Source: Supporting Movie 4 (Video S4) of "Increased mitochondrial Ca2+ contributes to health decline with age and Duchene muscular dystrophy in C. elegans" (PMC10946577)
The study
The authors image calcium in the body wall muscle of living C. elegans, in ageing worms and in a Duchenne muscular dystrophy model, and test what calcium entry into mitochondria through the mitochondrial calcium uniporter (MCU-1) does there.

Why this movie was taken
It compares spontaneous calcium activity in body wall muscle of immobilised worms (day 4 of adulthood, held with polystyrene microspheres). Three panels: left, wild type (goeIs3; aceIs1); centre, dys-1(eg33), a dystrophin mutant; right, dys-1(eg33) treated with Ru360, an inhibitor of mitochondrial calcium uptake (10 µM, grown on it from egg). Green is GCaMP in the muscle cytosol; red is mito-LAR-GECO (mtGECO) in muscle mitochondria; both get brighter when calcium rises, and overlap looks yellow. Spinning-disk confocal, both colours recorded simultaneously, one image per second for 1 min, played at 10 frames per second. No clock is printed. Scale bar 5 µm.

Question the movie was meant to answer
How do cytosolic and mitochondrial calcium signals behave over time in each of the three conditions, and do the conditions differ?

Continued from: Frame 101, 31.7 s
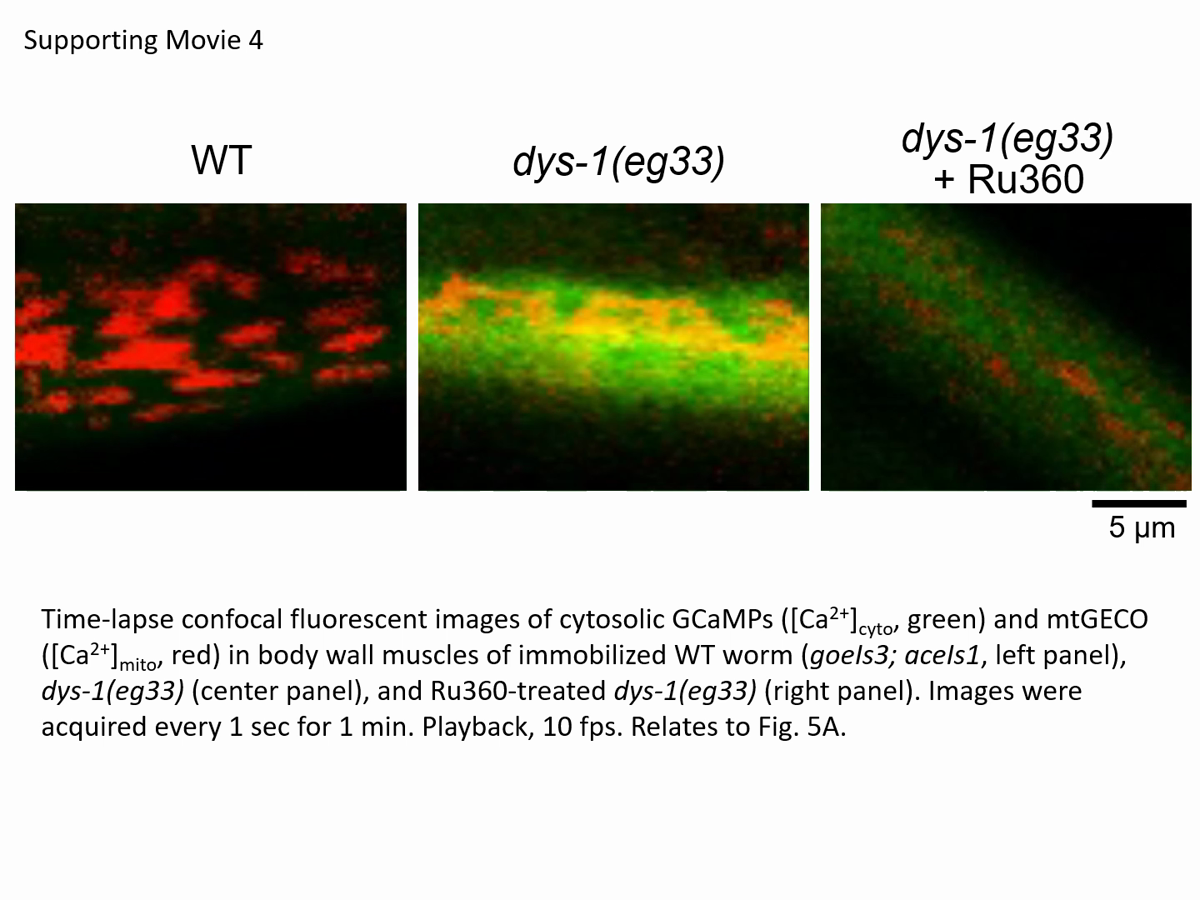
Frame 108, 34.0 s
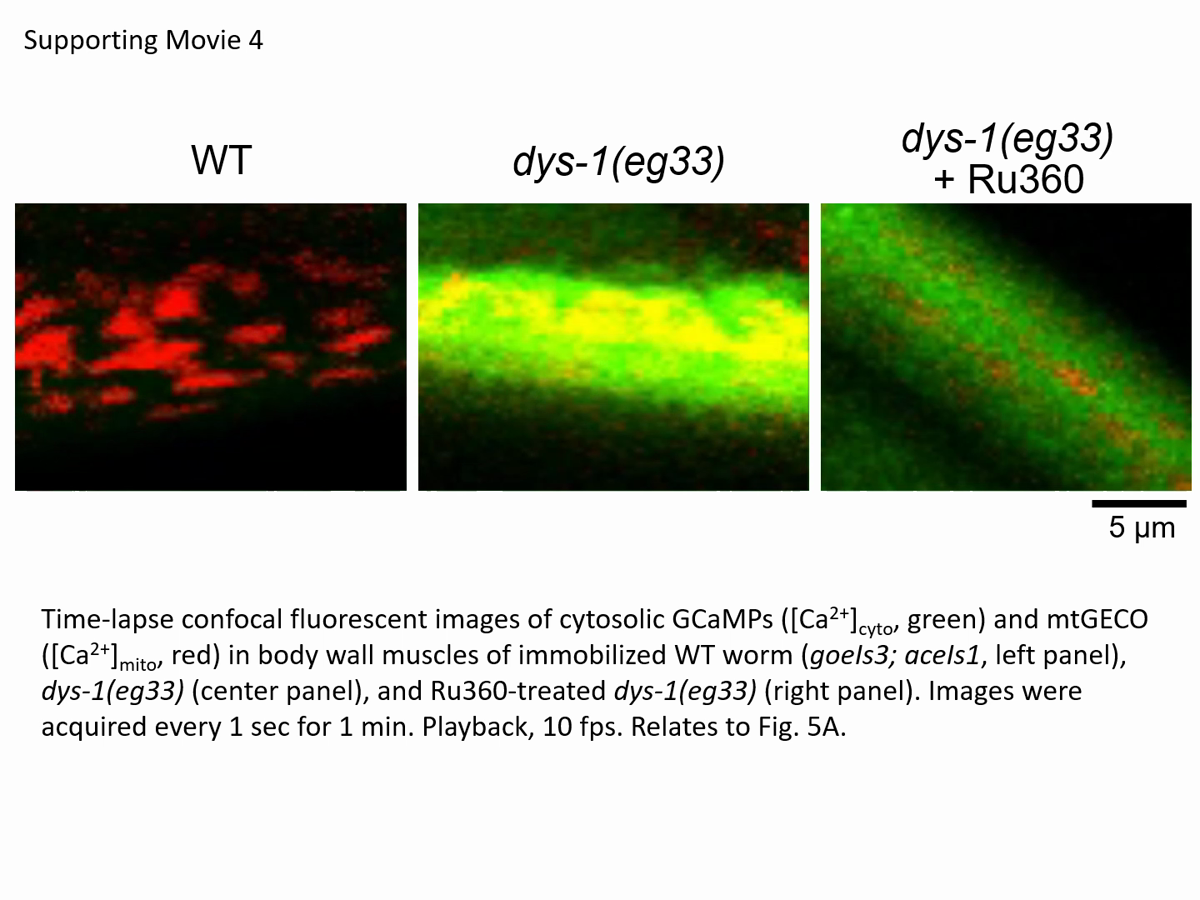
The untreated dys-1 muscle is still building its transient. Cytosolic GCaMP brightens strongly through and beside the mitochondrial band by 33.0 s and is higher still beside it at 34.0 s, so calcium entry and release outpace removal. The rise spans at least two imaging intervals, more like the Ru360-treated cell than the abrupt wild-type events; slower activation or repeated excitation could explain it. The muscle also contracts: landmarks along its mitochondrial band draw together by about 4% of their spacing. The band is now almost wholly overlapped by GCaMP, so this does not show added matrix uptake.

The Ru360-treated muscle rises again by 34.0 s, about 13 s after its first transient and with GCaMP still well above its opening rest. The probable neighbour beyond the dark gap brightens too, suggesting shared motor input or electrical coupling, which body wall muscle cells are known to have (PMC3793928). Its mitochondria remain faint, again consistent with blocked uptake.

Wild-type cytosol returns to rest, and its mitochondria dim only slightly, staying about a quarter brighter than at the same stage after the first transient. This fits slow efflux from a fuller matrix.

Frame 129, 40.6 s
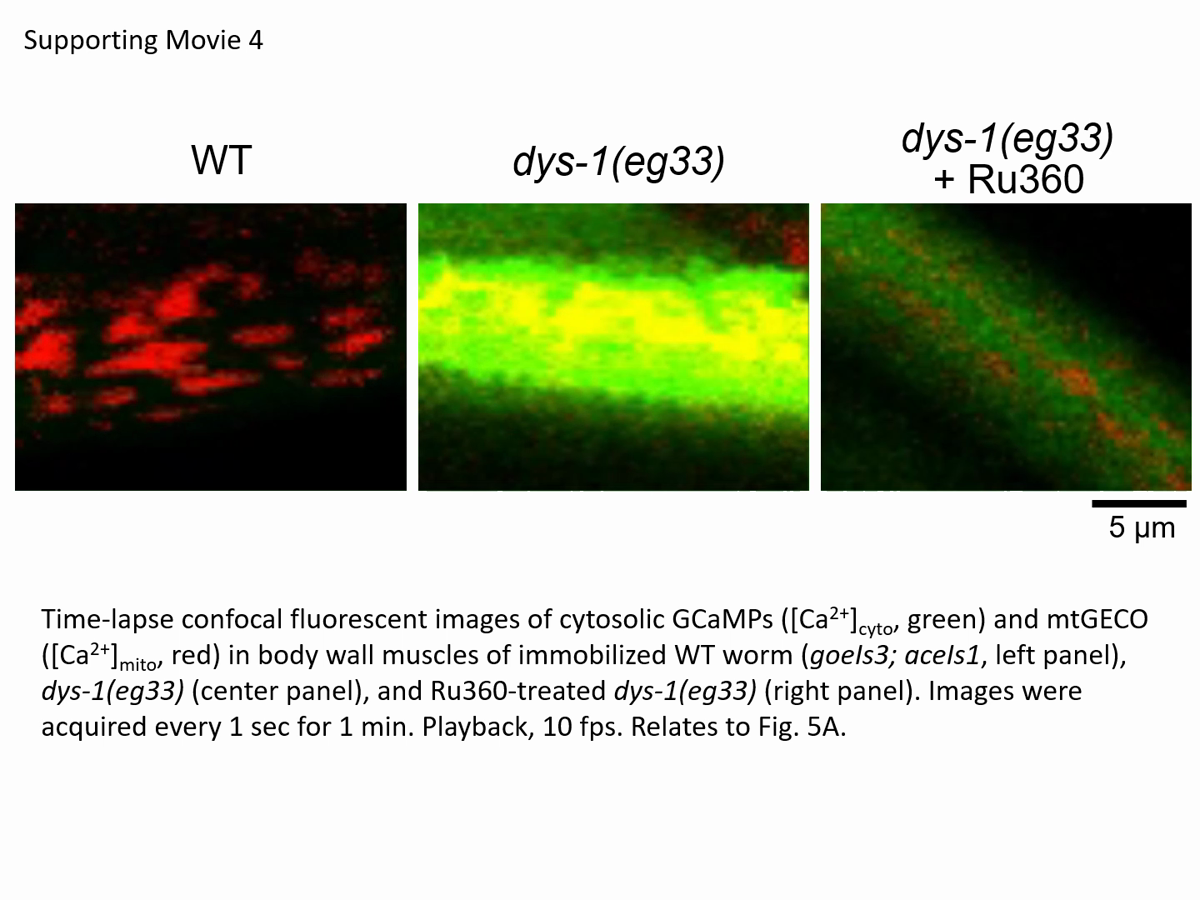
The untreated dys-1 muscle cannot bring its cytosolic calcium down: GCaMP goes on climbing to about 37 s, stays high and spreads more evenly through the cell, about 9 s after the rise began, whereas each wild-type transient was over within about 4 s. The myofilaments respond to it, because the visible stretch of muscle keeps shortening and is about 10% shorter by 40.6 s. Entry and release must still match or exceed removal, through prolonged or repeated excitation, a leak, or weak clearance. Dystrophin-complex mutants are known for prolonged muscle excitation linked to mislocalised SLO-1 potassium channels (PMC2788698). Such a plateau would favour matrix loading through MCU-1, but overlap and near-clipped signals hide any increase.

The Ru360-treated muscle, and its probable neighbour, peak at about 34 s and then fade slowly; at 40.6 s its GCaMP is still more than half the peak. It nonetheless declines while the untreated mutant does not, which weakens my suggestion that lost uniporter buffering slows clearance; dystrophin loss is the likelier cause. Its mitochondrial rows remain weak, with no clear loading.

Wild-type cytosol stays at rest, and its mitochondria dim by about a tenth while remaining well loaded.

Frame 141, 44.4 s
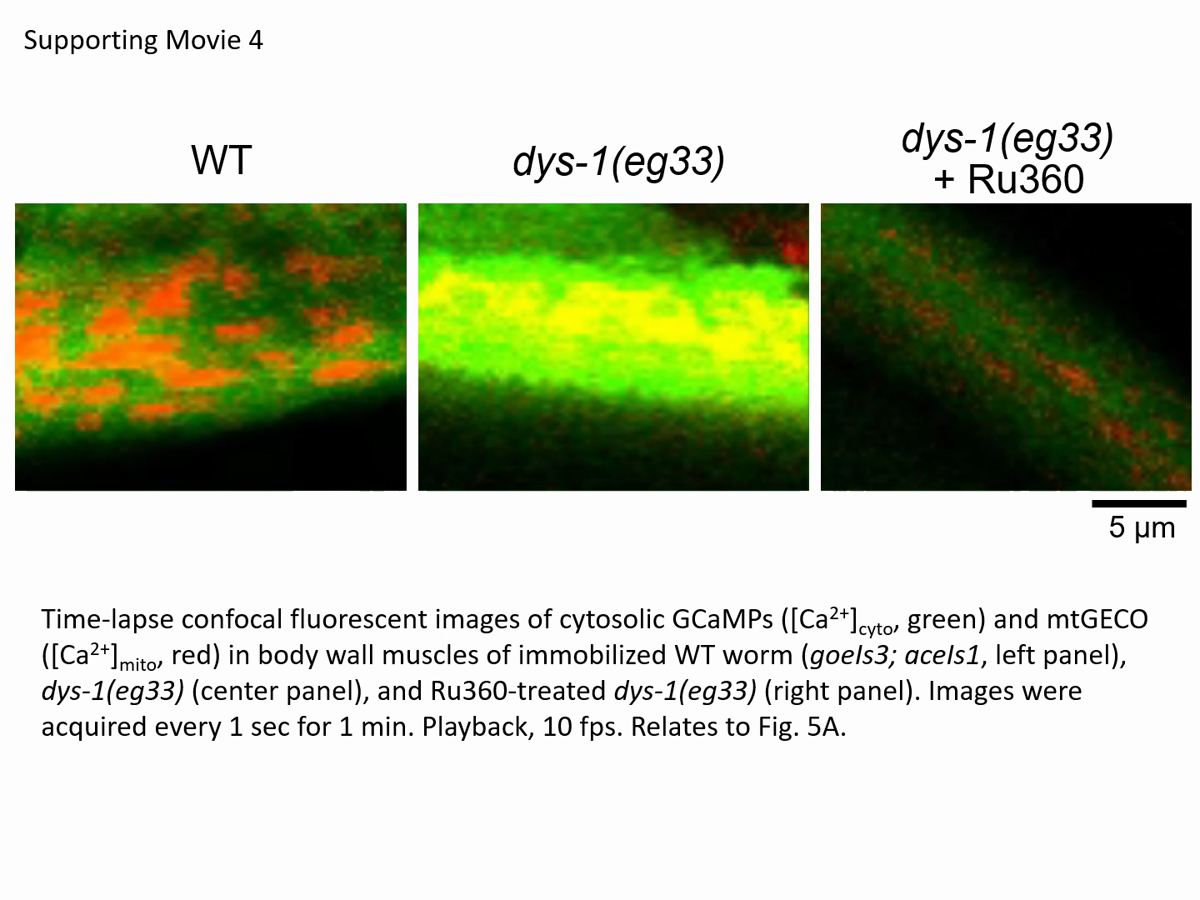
The wild-type muscle fires a third time: cytosolic GCaMP is at rest through 42.5 s, barely lifts by 43.8 s, then brightens throughout the visible cell by 44.4 s. Its transients have come roughly 14 and 16 s apart, each from full cytosolic rest, which suggests recurring motor input or slow intrinsic excitability with complete clearance in between. The matrix did not reset in the same way: just before this event mtGECO was about a quarter higher than just before the second, at the same resting GCaMP. Uptake at each transient followed by slow efflux would leave such a residue. The mitochondria brighten again with the new rise, and renewed MCU-1 uptake would fit, but GCaMP overlap prevents a firm reading yet.

The untreated dys-1 muscle holds its plateau, now about 13 s after onset, and stays contracted, with the visible stretch some 12% shorter than before the rise. In that time a wild-type cell would have fired, recovered and been nearly ready to fire again. The Ru360-treated muscle continues to settle but remains above its opening rest, leaving weak mitochondrial rows in a hazy cytosol. It shows no visible matrix load from this event, as blocked uptake predicts.

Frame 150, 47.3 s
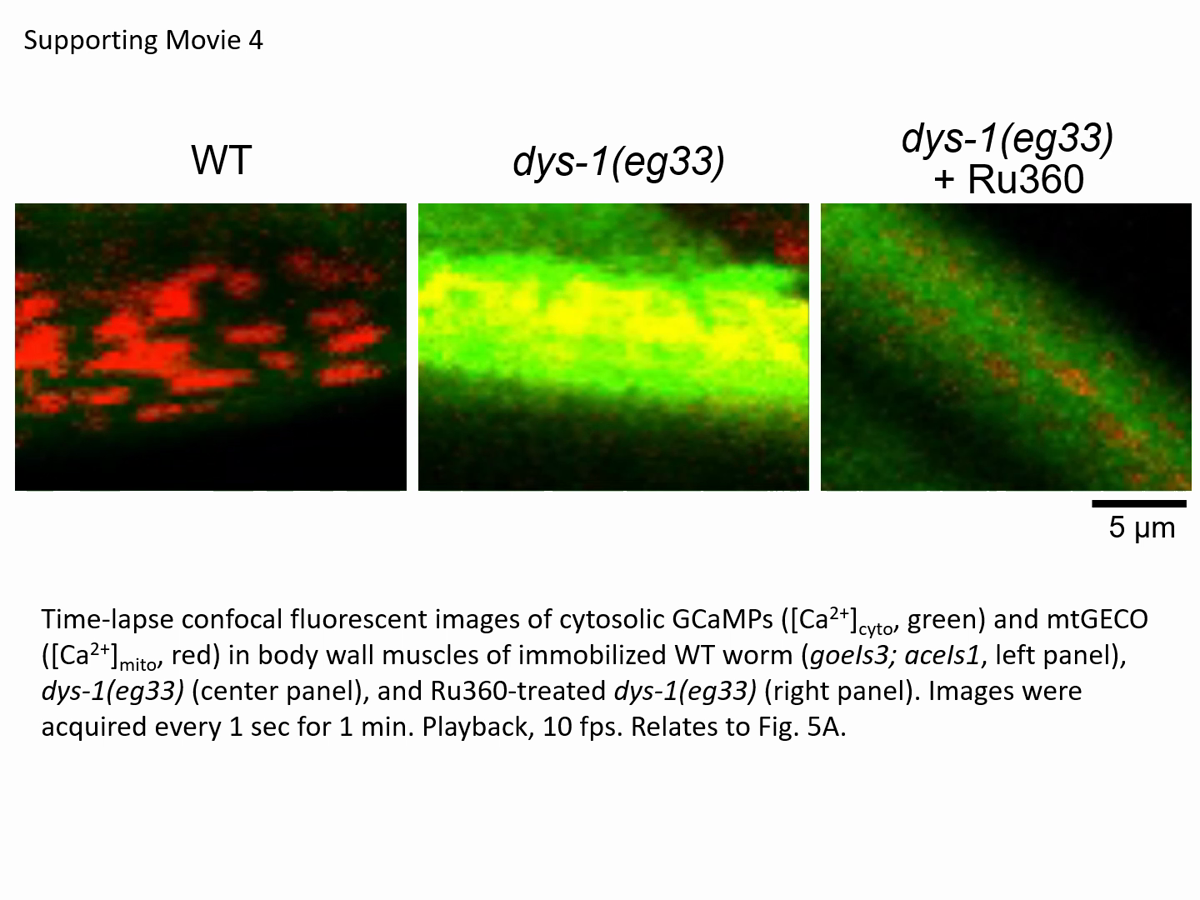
The wild-type muscle clears its third transient as quickly as the first two: GCaMP is falling by 45.4 s and, by 47.3 s, only a weak haze remains, about 3 s after full onset. Three similar recoveries show dependable calcium removal, probably led by SERCA. The mitochondria, including the pieces near the edge, stay bright as the cytosol dims, so their signal is not GCaMP overlap. At this stage of recovery mtGECO is about a quarter above its level after the first transient and slightly above that after the second. The matrix therefore builds up over repeated events, with smaller gains as it fills or as the brightest pieces near the top of the display.

The Ru360-treated muscle begins a third rise, visible by 46.3 s and stronger at 47.3 s, with its probable neighbour brightening again. Its rises recur about every 13 s, close to the wild-type rhythm, so repeated excitation persists without dystrophin. This one is weaker than the first two, and starts from a cytosol that had not returned to rest. The mitochondrial rows remain weak, with no clear loading.

Untreated dys-1 holds its plateau and its contraction, about 16 s after onset, still failing to restore resting cytosolic calcium.

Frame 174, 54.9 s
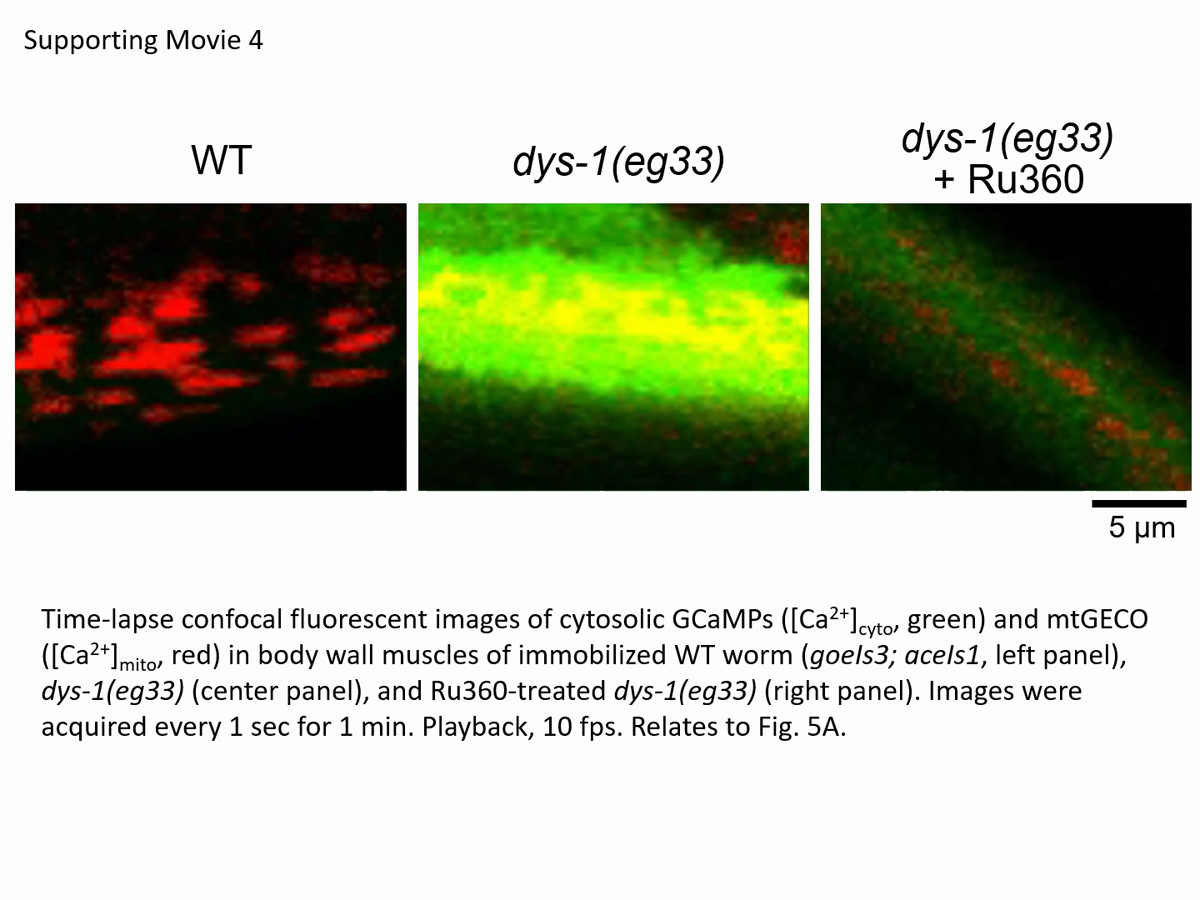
The untreated dys-1 muscle still cannot clear its cytosolic calcium: GCaMP stays high about 23 s after onset, with fluctuations but no clear decline, and the visible muscle stays about 12 to 13% shortened. Calcium entry or release must be matching removal, in a muscle whose matrix already looked heavily loaded. Small shifts in the GCaMP–mtGECO overlap are too slight to read as matrix loading or emptying.

The Ru360-treated muscle peaks at about 47.3 s and then fades steadily, but at 54.9 s its GCaMP is still more than half that peak and well above its opening rest; the probable neighbour falls further. Its mitochondria stay weak. It also lacks dystrophin, so dystrophin loss alone does not force a plateau, although its clearance is slow. Lifelong block of MCU-1 may limit matrix overload and spare ATP for SERCA, but one cell per condition cannot show this.

Wild-type cytosol settles fully to rest. Its mitochondria dim by about a seventh, as after the earlier transients, which fits slow efflux, yet remain brighter than before any previous firing, so a matrix residue persists.

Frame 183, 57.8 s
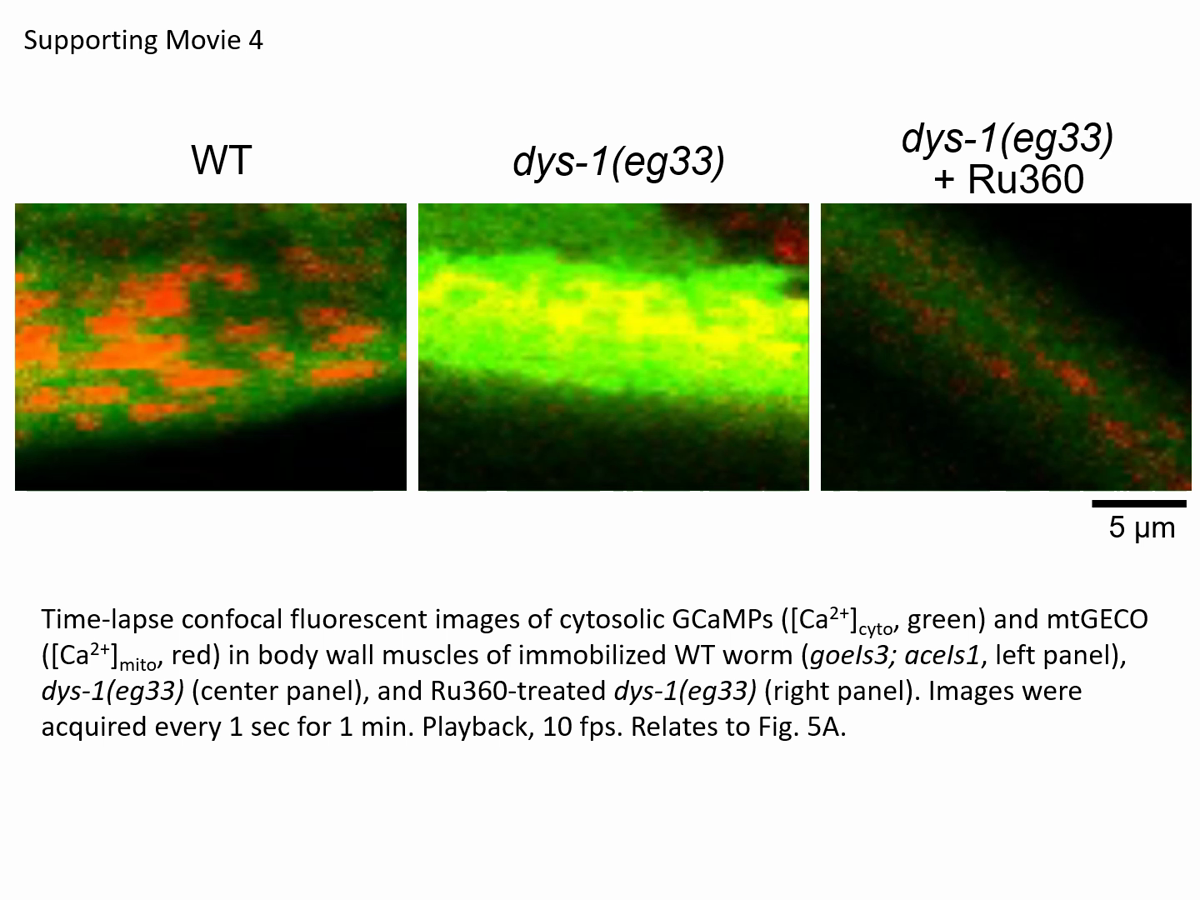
The wild-type muscle fires a fourth time: its cytosol stays at rest through 57.1 s, then GCaMP brightens right across the visible cell by 57.8 s. This comes about 13 s after the third transient, so the events have recurred every 13 to 17 s, always from full rest, as expected if recurring excitation is followed by complete calcium removal. The mitochondria hold their mtGECO signal up to this onset, then look fuller, including the small pieces near the edge. The same change accompanied earlier transients, so fast MCU-1 uptake is plausible, but GCaMP overlap or slight movement in the same second could also produce it.

The untreated dys-1 muscle keeps its cytosolic plateau about 26 s after onset, nearly twice the wild-type interval between events, over a still-loaded matrix. The Ru360-treated muscle settles slightly further, with weak mitochondrial rows. After repeated rises it shows no visible lasting matrix load, consistent with blocked uptake, although low sensor expression could also keep it dim.

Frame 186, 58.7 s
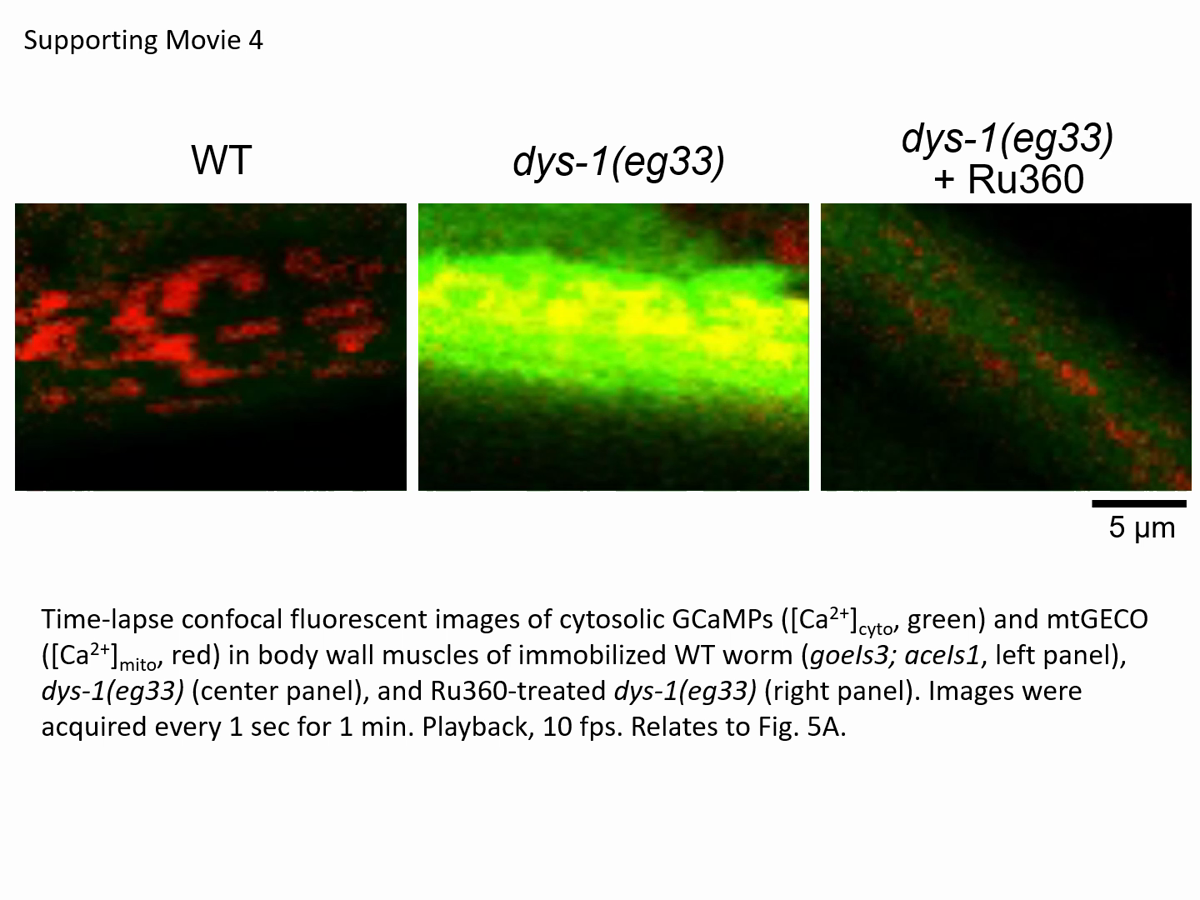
The wild-type muscle's recovery from its fourth transient is not shown. GCaMP seems to vanish within one imaging interval and every mitochondrion, including the arched one with its far limb, returns to its place and brightness in the opening image, because this panel starts again from its beginning. The sudden drop therefore says nothing about SERCA or pumps, and the dimmer mitochondria say nothing about matrix efflux. What remains valid is the onset just before, when the cell fired from full rest over a matrix already fuller than before earlier events.

The untreated dys-1 muscle keeps its plateau, about 27 s after onset, and stays contracted, so removal has still not overtaken entry and release. The Ru360-treated one goes on fading slowly, with GCaMP still several times its opening level and weak mitochondria that show no load. With one cell per condition, the clearest contrast remains failed cytosolic recovery in untreated dys-1.

